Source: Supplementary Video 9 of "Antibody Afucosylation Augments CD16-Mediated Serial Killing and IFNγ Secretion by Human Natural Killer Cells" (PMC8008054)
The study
The authors coat CD20-bearing human B-cell lines with an anti-CD20 antibody, either the normal IgG1 or a version lacking fucose (anti-CD20-AF, which binds the NK receptor CD16 more tightly), add primary human NK cells from blood donors, and film contacts between individual cells.

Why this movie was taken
It is one of the examples in a three-dimensional gel (Matrigel), used as a more physiological setting than flat microwells. NK cells (Calcein Red-Orange) are shown in blue, 721.221 target cells (Calcein Green) in green, and dead cells (To-Pro-3) in red, over brightfield. One NK cell was added per three targets. The caption does not say which antibody coats these targets. Single enlarged region, confocal, 20x objective; no scale bar seen. The methods give one image every 3 min for 6 h, which fits the 121 frames, but the printed clock runs from 00:00 to 02:00 without units, so the true time scale is uncertain.

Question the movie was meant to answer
How do NK cells in a 3D gel interact with the target cells around them, and what becomes of those targets over time?

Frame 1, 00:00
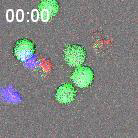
Human NK cells are hunting 721.221 B cells inside a protein gel. They must crawl through the matrix and reach each target, because killing requires direct contact. The targets carry anti-CD20, and its Fc end engages CD16 on the NK cell. In NK cells generally, that signal tightens adhesion, polarises lytic granules to the synapse and releases perforin and granzymes. 721.221 cells also lack most classical HLA class I, so weak inhibition may favour killing even without antibody. Afucosylated antibody would strengthen CD16 binding, but which version coats these cells is not stated. The movie asks how many targets each NK cell engages, and whether they die.

Hunting is already under way. Five targets are round and retain Calcein Green, so their membranes are intact; three sit in a touching chain with no NK cell on them. One NK cell is pressed against a separate live target, and their signals overlap at the junction, though one cell may partly lie above the other. Its other side abuts a To-Pro-3-positive dead cell, possibly an earlier victim, but that death preceded filming. A fainter dead remnant lies beyond the chain. A second NK cell is free and elongated, a shape that suggests crawling.

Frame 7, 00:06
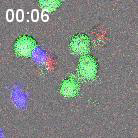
The bound NK cell keeps its grip on the live target but has not yet breached it. The contact slides from the target's underside round to its flank, and the signals that overlapped now lie side by side, which favours the earlier idea that the NK cell was partly over or under the target. The target retains Calcein Green and takes up no To-Pro-3. The synapse may still be maturing, the hit may be sublethal, or inhibition may be holding it back; granule release cannot be seen here. The NK cell also stays against the dead cell, so it has not cleanly detached from that body.

The free NK cell crawls toward the targets, trailing a thin tail midway, typical of amoeboid migration, but touches none. A third NK cell enters at the edge.

The chained targets are not passive: the middle one stretches and puts out faint lobes, and the chain shifts toward the dead remnant. With no NK cell visible on them and calcein retained, this is probably B-cell motility rather than death blebbing.

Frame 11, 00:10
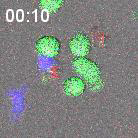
The NK cell still holds its live target without breaching it, and the junction proves tight but mobile. The target swings round the NK cell by nearly its own diameter, fastest at the end, yet never separates. The neighbouring chain does not make the same shift, so stage drift cannot explain it. Adhesion through integrins and antibody-bound CD16 probably holds the pair while NK actin pulls, or the target crawls. Retained calcein and no To-Pro-3 entry mean no lysis yet. The dead cell travels along with the NK cell, so the two are probably stuck together.

The free NK cell has stalled: it barely advances while putting out and withdrawing protrusions, ending branched, as if probing the matrix. The third NK cell has left view.

The middle chained target extends one way, then elongates along another axis, with a lobe at its far end. Such reversible shape change, with calcein kept, strengthens the motility reading over death blebbing.

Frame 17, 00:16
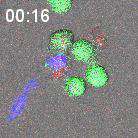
The held target is now probably being breached. Its Calcein Green holds until about 00:12, falls by roughly 40% over 00:13 to 00:14, and then stays near that level, leaving a dimmer, grainier cell while its neighbours stay bright. That selective loss suggests dye leaking through a damaged membrane, as perforin pores would allow, though a focus shift could contribute. The leak slows instead of running to completion, so the membrane may be partly resealing; in other work perforin-damaged targets can repair their membrane and exclude large death dyes (PMC3171411). Scattered To-Pro-3 signal appears over the cell but no clear nuclear stain, so death is likely but not yet confirmed. The NK cell stays against it and the old dead body, and all three shift toward the chain.

The fading target ends up beside the chain's upper cell, potentially giving this NK cell another victim within reach. That chain is dynamic: its middle cell rounds up and separates from the upper one, which later extends a faint lobe back toward it. Both keep calcein, again fitting motility.

The free NK cell ends its stall. It compacts, then stretches into a long process toward the conjugate while its rear barely moves, suggesting front protrusion outpaces rear retraction in the gel.

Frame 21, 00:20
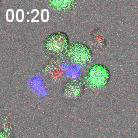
The NK cell now appears to be attacking in series. It lets go of the fading first target, bends around the old dead body and presses onto the lowest chain cell by about 00:18 to 00:19, passing over the upper chain cell I had suggested as its next victim. That new target dims markedly by 00:20 while the middle chain cell stays bright, so perforin damage probably came within a frame or two of firm contact, far sooner than on the first target. Residual lytic granules that are already polarised could explain the speed, though sinking out of focus could mimic some of the loss. Neither target shows clear To-Pro-3 uptake, so nuclear entry of the dye may lag behind calcein leakage. The NK cell then shifts back toward the upper chain cell, abutting its underside.

The second NK cell's rear catches up abruptly by 00:17, completing the stretch-and-retract cycle. It then slows and elongates again, still touching no live target. The middle chain cell's brief lobe at 00:18 retracts, again fitting motility.

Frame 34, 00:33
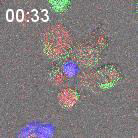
One NK cell has now probably hit four targets, the last two in overlapping contacts. By about 00:22 it lies at the junction of the upper and middle chain cells and touches both, then presses harder on the middle one from about 00:25. The upper cell's calcein is down to half by 00:25 and a third by 00:27. The middle cell, bright and mobile until then, loses most of its dye abruptly at 00:28 to 00:29, leaving only a bright crescent. The untouched target at the field edge stays bright, arguing against bleaching.

Death is now clear in the first and lowest targets: both fill with To-Pro-3 mainly from 00:30 to 00:33, well after their calcein faded. This supports perforin damage over focus loss and suggests a slow passage from early leak to lysis. Although hit at different times, the two lyse almost together. The first swells and pales, as expected when water enters through a failing membrane, whereas the lowest, swollen until 00:30, collapses to roughly 70% of that width as it stains. A faint bleb forms beside the middle cell. The last two stain only weakly so far.

The killer rounds up among its victims but keeps its dye, so it survives the lysis. The second NK cell crawls away to the field edge without touching a live target.

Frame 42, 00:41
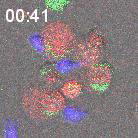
Lysis is finishing in the victims, and it is far more synchronous than the hits. To-Pro-3 rises in the two targets that had stained only weakly, strengthening the case that all four hits were lethal. The four losses of calcein were spread over 00:13 to 00:29, yet all four To-Pro-3 rises reach their halfway point within about 00:31 to 00:37. The later victims passed from leak to lysis faster, so one NK cell's successive hits end as nearly simultaneous deaths. The middle chain cell still keeps a calcein crescent, so its dye loss is incomplete. The first target is swollen and stained throughout, as expected once the membrane no longer holds back water or dye.

NK cells converge on the dead. The second NK cell had lingered at the field edge and now probably returns with a companion. Between 00:36 and 00:38, large To-Pro-3-positive remains with a little calcein slide into the cluster alongside them. Dead cells cannot crawl, and the older victims shift much less, so NK cells are probably towing them through lingering adhesion. That death happened out of view, and its killer is unknown.

A lobed NK mass with about twice the area of one cell presses on the compact lowest victim at 00:37. By 00:40 separate NK cells sit at the centre, below, and beside the first target, so I can no longer tell which is the serial killer. None touches the remaining live target, which stays bright.

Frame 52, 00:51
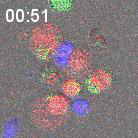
The NK cells have stopped gaining victims, but they still work among the dead. To-Pro-3 strengthens in the upper and middle chain cells until they match the earlier victims, so their membranes stay open. The middle cell's remaining calcein moves from its underside to its flank, perhaps because the corpse is turning.

The lower NK cell keeps returning to or holding a compact dead cell. Both rise together by 00:51, while the swollen body behind stays roughly in place, which supports towing through lingering adhesion. Antibody still on the corpse could keep engaging CD16; in other work, blocking CD16 shedding prolongs contact with antibody-coated targets (PMC6122987). Their dyes mix only briefly at the junction, so this is overlap, not NK death.

The NK cell beside the first target slides round its lower side at 00:49, crosses over or under the swollen body at 00:50, and emerges on the opposite side at 00:51. There it and the central NK cell probably form one elongated mass wedged between two corpses, which have shifted. The corner NK cell changes shape without reaching a target. The live target stays bright and untouched, so killing still seems limited by contact.

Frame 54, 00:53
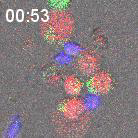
NK cells are still hauling dead targets through the gel, and one corpse now lies against the live cell. By 00:52 the swollen first target has swung about two-thirds of its own diameter around the NK mass and then nearly stops, while small remnants on either side shift much less. NK pushing or pulling probably moved it, perhaps helped by recoil of the strained gel.

That NK mass compacts, then resolves into two touching cells at 00:53, supporting the earlier suspicion. The upper one extends a thin process over the neighbouring corpse. The first target's body still separates them from the live cell, which keeps its calcein.

The lower NK cell moves toward the middle chain cell and abuts its underside, with its compact corpse following. The swollen body behind now travels too, so my earlier view of it as largely left behind no longer holds; the two corpses are probably stuck together. The middle cell's calcein crescent shifts underneath and back to its flank, consistent with the corpse rocking. No new lysis appears.

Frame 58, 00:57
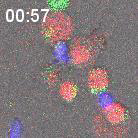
The lower NK cell is now a moving hinge between corpses. It slips along the underside of the middle chain cell while its compact corpse swings beneath it from one side to the other, crossing well over its own diameter by 00:57, with the faint swollen body trailing. The compact corpse's residual calcein stays on the face turned away from the NK cell, so the corpse probably turns with a fixed contact instead of rolling freely. The middle cell's crescent likewise moves from flank to underside, staying close to the NK cell, which suggests it too is being turned, beyond the rocking I described. Lingering adhesion plus NK actin force would explain this. Their signals overlap most at 00:56, but the NK cell keeps its dye, so this is not NK death.

The upper NK pair withdraws its process and compacts into one mass I cannot separate. The upper chain corpse shifts alongside it, opening the cluster. The live target stays bright, shielded by the first victim.

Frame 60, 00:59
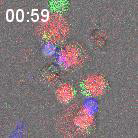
The NK cells stay motile and attached to their victims, but they open no new targets. The lower NK cell barely moves by 00:58 while its compact corpse swings back beneath it by almost its own diameter. Then the NK cell itself crawls along under the middle chain cell, and the corpse and faint swollen body come with it. That sequence suggests a flexible adhesive tether first and towing second; recoil of the strained gel could have helped the first swing. The middle cell's calcein crescent turns from underside to flank even before the NK cell advances, so my suggestion that it stays close to the NK cell no longer holds. Their contact probably slips.

The upper NK mass resolves again into two cells by 00:59. One rounds up beneath the first victim; the other overlaps the upper chain corpse, which shifts toward it, away from a nearly stationary remnant. The overlap could be adhesion or stacking in depth, and retained NK dye argues against lysis. The live target keeps its calcein, with no NK cell touching it.

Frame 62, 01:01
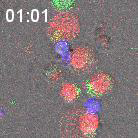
The NK cells keep gripping and rearranging corpses, with no new lysis. The two upper NK cells draw together into one elongated mass between the first victim and the upper chain corpse. Those corpses begin moving with them at 01:00, while the middle chain cell and live target barely shift, so NK force on adherent bodies is the likely cause. By 01:01 nearly everything, even distant remnants, moves the same way, so part of that later shift is stage drift or bulk gel movement, not towing.

The NK signal that overlapped the upper corpse now lies cleanly beside it and stays bright. This favours stacking in depth over dye mixing, and again argues against NK death.

The lower NK cell hardly moves beyond the shared shift, but its compact corpse swings directly beneath it, residual calcein still facing away, consistent with a flexible but persistent adhesion. The corner NK cell fades from view by 01:00, and NK signal at the field edge at 01:01 may be the same cell. The live target keeps its calcein, with no NK contact.

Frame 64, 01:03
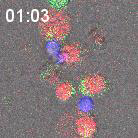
The upper NK pair pulls itself and its neighbouring corpses together, while the lower NK cell begins to loosen its grip. Most of the cluster shifts the same way by 01:02, as drift or gel movement would produce, but the upper NK cells, the upper chain corpse and the first victim go further than the lower corpses, so local NK traction probably adds to it. The pair separates partly at 01:02, and its lower member presses into the upper chain corpse. By 01:03 its dye overlaps To-Pro-3 at that junction. The rest of the cell keeps its dye, so overlap in depth or a tight re-contact is more likely than NK death.

The lower NK cell rounds up under the middle chain cell, and a narrow gap opens between it and its compact corpse, with faint To-Pro-3 signal between them. Detachment may be starting, though a thin tether could remain. The edge NK signal disappears. The live target retains calcein, still with no NK contact.

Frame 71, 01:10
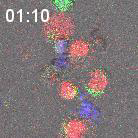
The lower NK cell switches from holding to probing, still opening no new victim. Round until 01:05, it thrusts a thick process between the lowest and middle chain corpses at 01:06, rounds up by 01:08, then sends out lobes and another thin process by 01:10. As the first process enters, the middle corpse tilts and its calcein crescent turns from flank to underside, so NK force probably rotated it, directly or through the gel.

The compact corpse moves to one side, then swings back beneath the NK cell by about its own diameter between 01:06 and 01:08. Despite the gap, a thin tether may persist, so detachment remains unproven; gel recoil is an alternative.

The upper NK pair compacts at 01:04, then separates. One member stays against the first victim while the other moves off the upper chain corpse, its To-Pro-3 overlap gone, arguing against NK death. They come back together in tandem by 01:09. Both look dimmer, perhaps from focus. The live target keeps calcein, with no NK contact.

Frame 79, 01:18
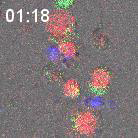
The lower NK cell keeps probing and holding corpses, but still has no live prey. It withdraws its process from between the two chain corpses by 01:11, narrows into a waisted shape at 01:14 as one lobe presses toward the middle corpse's calcein crescent, then stretches diagonally at 01:15 and lies lengthwise beneath that corpse by 01:18. A narrow waist could mean squeezing through a tight gel pore. The compact corpse moves up with it, farther than its neighbours' small shared shift, which again favours a persistent tether over completed detachment.

The upper NK pair diverges. One cell leaves the first victim around 01:14, rounds up and brightens, showing that its earlier dimness was probably focus, not dye loss. Its partner stays small and dim. Between 01:17 and 01:18 the upper chain corpse abruptly moves toward them and overlaps this dim cell, probably pulled by NK contact. The mixed calcein-red and To-Pro-3 signal may be stacking; damage to that NK cell cannot be excluded yet. The visible live target remains bright, without NK contact.

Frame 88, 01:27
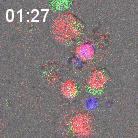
The brighter upper NK cell climbs over or under the upper chain corpse and probably drags or pushes it along. It presses in from the corpse's flank by 01:20, stays at the edge through 01:24, then overlaps it almost completely by 01:26 to 01:27. The corpse moves nearly its own diameter, mostly after 01:22, and opposite to the slight shared shift of the lower cells, so drift cannot explain it. Although the NK dye and To-Pro-3 now coincide, the corpse was stained beforehand and the NK dye is kept, so stacking in depth is likelier than NK lysis; the next separation will test this. The dim partner trails beneath, largely clear of the earlier overlap, which weakens the case for its death.

The lower NK cell retracts and rounds up by 01:21, then stays quiet beneath the middle corpse. Its dye is as bright as before, so it is intact, but the area it fills is about a third smaller than before it stretched out. A faint patch of NK dye remains beside it, perhaps a fragment left behind when the cell retracted, or a cell out of focus. The live target stays bright, with no NK contact, and no new lysis appears.

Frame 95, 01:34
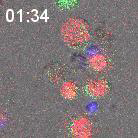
The upper NK cell comes off the top of the upper chain corpse still carrying about three-quarters of its earlier dye signal, passing the test I set. It emerges at the flank by 01:28 to 01:29, slides over the top at 01:30 and lies cleanly beside the corpse by 01:32 to 01:33, taking up no clear To-Pro-3. The merged signal was therefore stacking in depth, not NK death; the modest dimming could be a change of focus. The corpse moves away from the first victim as the NK cell wedges between them, so NK pushing or traction probably repositioned it. The dim partner stays irregular and weak; defocus or ill health could explain that, but To-Pro-3 does not mark it as dead.

The first victim jumps away from the live target at 01:30, opening a gap. The live target keeps its calcein, but no NK cell uses the opening.

The middle corpse's crescent turns from underside to flank while the lower NK cell stays round and barely moves, so active turning by that cell looks less likely here. At the edge, NK dye appears beside a To-Pro-3-positive body by 01:33 to 01:34, probably another NK–corpse pair whose history is unseen.

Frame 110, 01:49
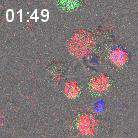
The upper NK cell is still carrying its old victim, the upper chain corpse, away from the cluster rather than finding new prey. It slides from between that corpse and the first victim onto the corpse's outer flank by 01:39, then stretches by 01:44 to 01:46 into a long body with a brighter foot on the corpse, though two cells could make this shape. By 01:49 NK dye covers much of the corpse, which has jumped outward by over half its diameter while the lower NK cell barely moves. NK contraction after stretching probably hauled it, through adhesion or lingering CD16–antibody contact. The overlap is probably stacking again, not NK lysis.

The dim partner stays beside the first victim and is left behind, so those two NK cells have separated. It shows no clear To-Pro-3.

The first victim moves farther from the live target, which stays bright with no NK contact. The lower NK cell remains compact between corpses, only narrowing slightly. No new lysis appears.

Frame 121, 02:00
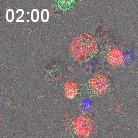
The upper NK cell stops hauling its old victim but stays attached. By 01:53 it slides from over the upper chain corpse to its outer flank, free of clear To-Pro-3, so the overlap was again stacking in depth, not NK lysis. Its dye is fading, however, to about half of the brightness it had before it mounted the corpse. The lower NK cell stays as bright as ever, so bleaching is not the reason; the cell may lie deeper or be losing dye. The corpse settles slightly back toward the cluster, perhaps as the strained gel relaxes.

The lower NK cell crawls sideways by about its own diameter, mostly before 01:55, leaving the underside of the middle corpse for the space among three corpses. The body beneath it partly follows, then drifts back, suggesting only a weak tether. The dim partner stays beside the first victim, faint but without marked To-Pro-3, so its health is unknown.

The movie ends with the four hit targets dead and at least two NK cells still moving among them, while the visible live target keeps its calcein and never gains visible NK contact. Contact thus looks limiting, though the unstated antibody prevents crediting afucosylation, and lingering on corpses may have slowed further hunting.

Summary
An NK cell kills by crawling through the gel, gripping a target and, as known from other work, releasing perforin and granzymes across the contact. Here one NK cell already held a live 721.221 cell at clock 00:00 and stayed on it until its Calcein Green dropped by roughly 40% at 00:13 to 00:14. The same cell then crossed to a chain of three targets. Their calcein fell in turn at about 00:20, 00:23 to 00:27 and 00:28 to 00:29, soon after each contact; for the last two it touched both targets at once. To-Pro-3 entry was far more synchronous: all four rises reached their halfway point within about 00:31 to 00:37, in the order lowest, first, upper, middle. The first victim swelled, as expected when a failing membrane lets in water, and the lowest collapsed as it stained.

From 00:36 the second NK cell probably returned with a companion, towing corpses, and the killer's identity was lost. Until 02:00 the NK cells pressed on, climbed over and dragged dead targets. None became clearly To-Pro-3-positive, but one became very dim and another lost about half its dye signal by the end. I saw no further lysis. One target with no visible NK contact stayed bright throughout.

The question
The movie answers it largely at the level of single contacts. It shows NK cells crawling, holding targets and moving between them, and all four initially live targets that were attacked end up To-Pro-3-positive. Frames from 00:00 to 00:29 support hits delivered one after another by one NK cell without it leaving the cluster; 00:30 to 00:44 show the four victims lysing nearly together. The caption's phrase, lysis of multiple targets "simultaneously", fits the lysis but not the hits. The untouched target, still calcein-bright at 02:00, argues against bleaching and suggests contact is needed, but it is a single cell partly at the edge. Granule release is unseen, and depth overlap makes some contacts uncertain. With no stated antibody, no matched control and unclear clock units, the movie cannot assign the killing to CD16 or afucosylation, or give a firm rate.

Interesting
Later hits came sooner after contact, and the lag from calcein loss to To-Pro-3 entry also shortened, from about 18 clock units in the first victim to 9 to 11 in the others. This runs against other work with rituximab-coated cells, where first kills tended to be faster than later ones, although not significantly (PMC6122987). The NK cell may stay polarised or primed, or the first hit may have been weak and partly repaired. Confidence is low to moderate, with one cell and a first contact that began before filming. Faster volumetric imaging of labelled granules, NK calcium and target damage across many serial killers would test this.

Calcein fell well before clear To-Pro-3 staining, and the middle chain corpse kept a calcein crescent at 00:33, 00:57 and 01:18. In other work, perforin doses that deliver granzyme can leave large death dyes excluded (PMC3171411), so early leakage may precede a later, granzyme-driven rupture, with some dye trapped in a sealed bleb or compartment. I am fairly sure of the lag and crescent, but not of the cause. Membrane, organelle and caspase reporters imaged in three dimensions would help.

NK cells kept hold of corpses and moved them for much of the movie, and no new kill followed. In flat wells, shedding of CD16 helps NK cells detach, and blocking it prolongs contact and increases NK death (PMC6122987), so poor detachment here could explain both the missing kills and the fading NK cells. The association is well supported; its cost and molecular basis here are guesses. Comparing normal and shedding-resistant CD16 in the gel, with an NK viability dye and the time to the next kill, would test it.

